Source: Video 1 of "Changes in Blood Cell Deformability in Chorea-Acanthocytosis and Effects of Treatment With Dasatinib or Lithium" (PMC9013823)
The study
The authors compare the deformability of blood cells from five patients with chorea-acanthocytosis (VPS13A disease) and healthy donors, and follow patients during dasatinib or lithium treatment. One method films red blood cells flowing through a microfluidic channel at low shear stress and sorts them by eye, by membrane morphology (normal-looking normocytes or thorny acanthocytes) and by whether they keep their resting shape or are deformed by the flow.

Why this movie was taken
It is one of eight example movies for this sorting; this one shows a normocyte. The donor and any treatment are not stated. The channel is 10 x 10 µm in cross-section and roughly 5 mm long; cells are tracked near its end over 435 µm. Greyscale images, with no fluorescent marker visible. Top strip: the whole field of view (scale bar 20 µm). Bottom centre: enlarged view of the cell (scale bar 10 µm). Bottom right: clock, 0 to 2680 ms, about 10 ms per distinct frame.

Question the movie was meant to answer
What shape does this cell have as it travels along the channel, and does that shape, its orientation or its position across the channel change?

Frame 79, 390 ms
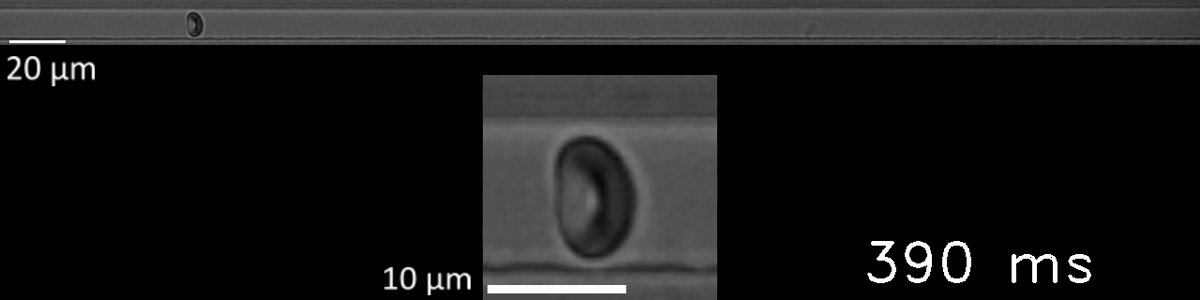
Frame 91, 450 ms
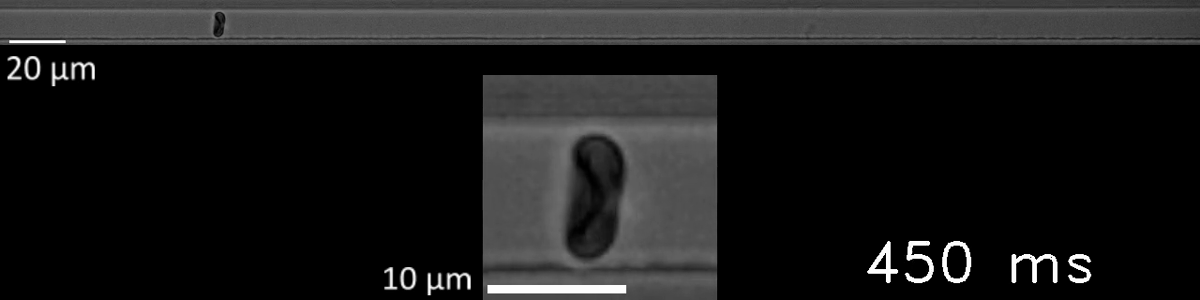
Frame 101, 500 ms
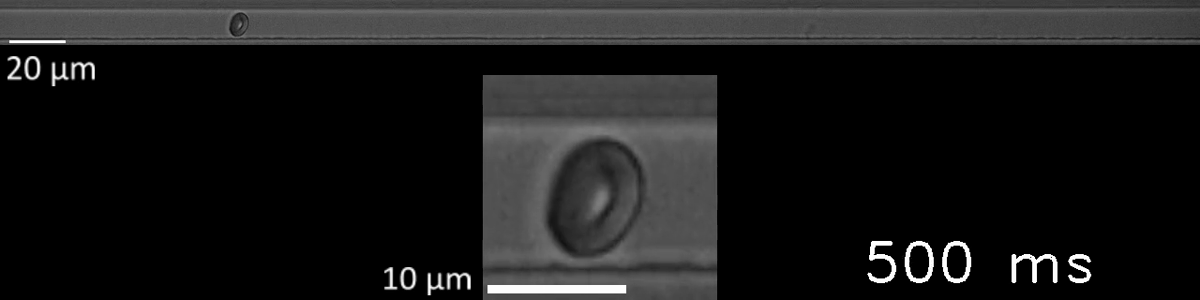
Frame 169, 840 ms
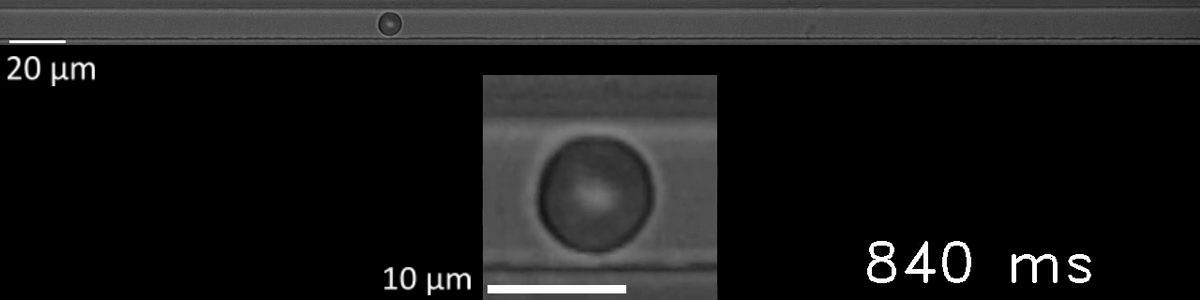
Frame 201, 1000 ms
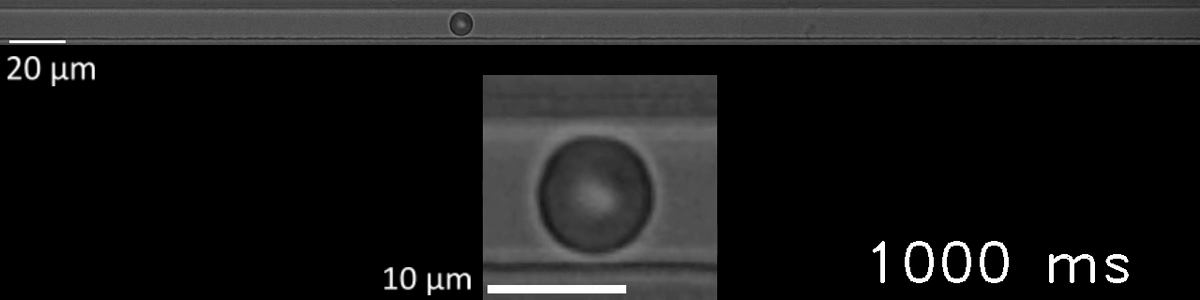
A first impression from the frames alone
A normocyte tumbles regularly, about one half-turn per 0.85 s, while close to the midline between the side walls. The frames show three edge-on passages near 430, 1300 and 2155 ms, each between slow face-on phases. The pale side switches from rear to front each time. The background expects sorting into kept or deformed shape and does not mention tumbling. Established knowledge: near-rigid discs tumble in weak shear, fastest when they stand across the flow. Inference: the visible side offset is at most about 0.35 µm, and rotation about the cross-channel axis needs shear in depth, so a hidden depth offset probably drives it. The puzzle is why a cell that has probably travelled millimetres has neither reached the axis nor stopped tumbling. Migration may be too weak at this stress, or the cell may be too undeformed to migrate.

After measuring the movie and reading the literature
An undeformed red cell tumbles down its channel
One red blood cell that keeps its resting disc shape passed edge-on three times, about 0.86 s apart, as it drifted down a narrow channel, slowing by 16-20% each time it stood across the flow; this is the known "tumbler" behaviour of red cells in weak flow.

A red blood cell at rest is a dimpled disc. In weak shear, if it does not deform, it can turn like a coin: slowly while lying along the flow, quickly while standing across it. One cell in this movie does that. What drives it was not tested: there is no depth view and no change of flow speed.

The cell stands edge-on three times, at 435, 1300 and 2145 ms. In 3 of 3 passages the pale side moves from rear to front, and in 2 of 2 intervals the contrast returns through zero only when the cell is face-on. It turns onward and does not rock. One constant slow-fast rotation describes the record (rms 0.15 µm, against 0.76 µm for uniform turning). It also slows by 16-20% at each passage, 3 of 3. Against a perfectly rigid disc, the cell opens faster than it closes, 3 of 3, and its rim flattens slightly. The first reader's observation is confirmed, including the side offset, within 0.27 µm of the midline.

Regular tumbling repeats in 0 of 5 other movies. Among three other cells sorted as undeformed, one passes edge-on once, one wobbles and one turns slowly in the image plane. Of two deformed cells, one is fixed; the other seems fixed but is too round to exclude small turns. Speeds differ, so this is no controlled comparison.

The reader's cause, a hidden depth offset, is plausible but strained. The turning rate asks for about 0.8-1.25 µm from mid-depth, and an upright disc has only about 0.9 µm of room. The estimate ignores walls, so proximity to floor or roof may matter. The speed dip fits an upright disc but says almost nothing about depth.

I first thought that simulations solved the puzzle of why the cell is still off axis. Read more fully, they do not: low-stress discoid cells sit only 1-10% of the radius off axis, in a stable shape, in a wider tube. Slow migration, an undecayed transient and wall effects all remain open.

The source paper names tumblers as a class of its parent assay but sorts only by deformation. Figures 1-3 and Supplementary Figure 2 show stills, probabilities and growth rates, with no dynamics. At 0.16 mm/s an undeformed cell is the expected outcome. Tumbling in microchannels is also described elsewhere.

This is a clean example of known behaviour; only the numbers for this cell are new. An orthogonal view is the decisive next test.

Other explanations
1. Rocking back and forth: refuted by the brightness switch in 3 of 3 passages and zero crossing only at face-on. About 2%.
2. Tank-treading or flow-induced shape change as the main cause: the biconcave profile appears at 3 of 3 passages and the outline is round between. For some deformation: flattened rear edge (frames 61-81) and front edge (271-275), and the before/after width difference in 3 of 3. About 1% as main cause; a minor contribution is likely.
3. Floor or roof proximity sets or helps the turning: for, the estimated offset meets or exceeds the geometric limit; against, nothing measured, depth not visible. About 30% as an important contributor.
4. An inlet transient not yet decayed: for, the lateral offset still drifts and low-stress simulated cells end near the axis in a stable shape; against, half-turn time changes little (865, 845 ms). About 45% as the reason it is off axis; not testable over 435 µm.
5. Cropping or repeated-frame artefact: strip and inset agree. Under 1%.

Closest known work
Nearest opened: PMC9013823 (source), which names tumblers as a class of the same assay; it gives no measurement of this cell.
PMC10994673 (passages): red cells in channels including 10 x 10 µm; calls cells that rotate or tumble 'unstable', mainly in wider channels, through off-centre flow in the parabolic profile; cites Fedosov's tumbling and snaking discocytes. Same motion and proposed cause; most cells in its square channel run centred, and no period is given in the passages read.
PMC10252257 (passages): excludes cells that rotate or tumble from the stable fraction.
PMC8541681 (section read): simulated low-stress discoid cells sit slightly off axis in a 15 µm tube, in a stable shape; differs in that no tumbling is described there.
PMC6470855 (passages): low-stress simulated cell imperfectly aligned and slowed; no tumbling returned.
PMC8767062 (abstract opening only): flip-flopping in linear shear.
Reichel 2019 and Fedosov: not opened, known through the above. Jeffery's law is established knowledge.
Left as new: only the numbers for this one cell.

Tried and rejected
The first script failed on a missing module. The segmentation in a check merged halo with cell; its shapes are discarded and replaced by a check, and only its speeds and frame-step check are kept. The speed dip as a test of depth offset: nearly independent of offset. Lateral drift as migration to the axis: the cell crosses the midline. My first reading that simulations explain the off-axis position: withdrawn after reading the section, because the simulated offset is smaller than needed here and the shape is stable. The formal 0.4 ms error of the half-turn time is too small and is not used. A statement that no wall mark lies at the passages was untested and is removed.

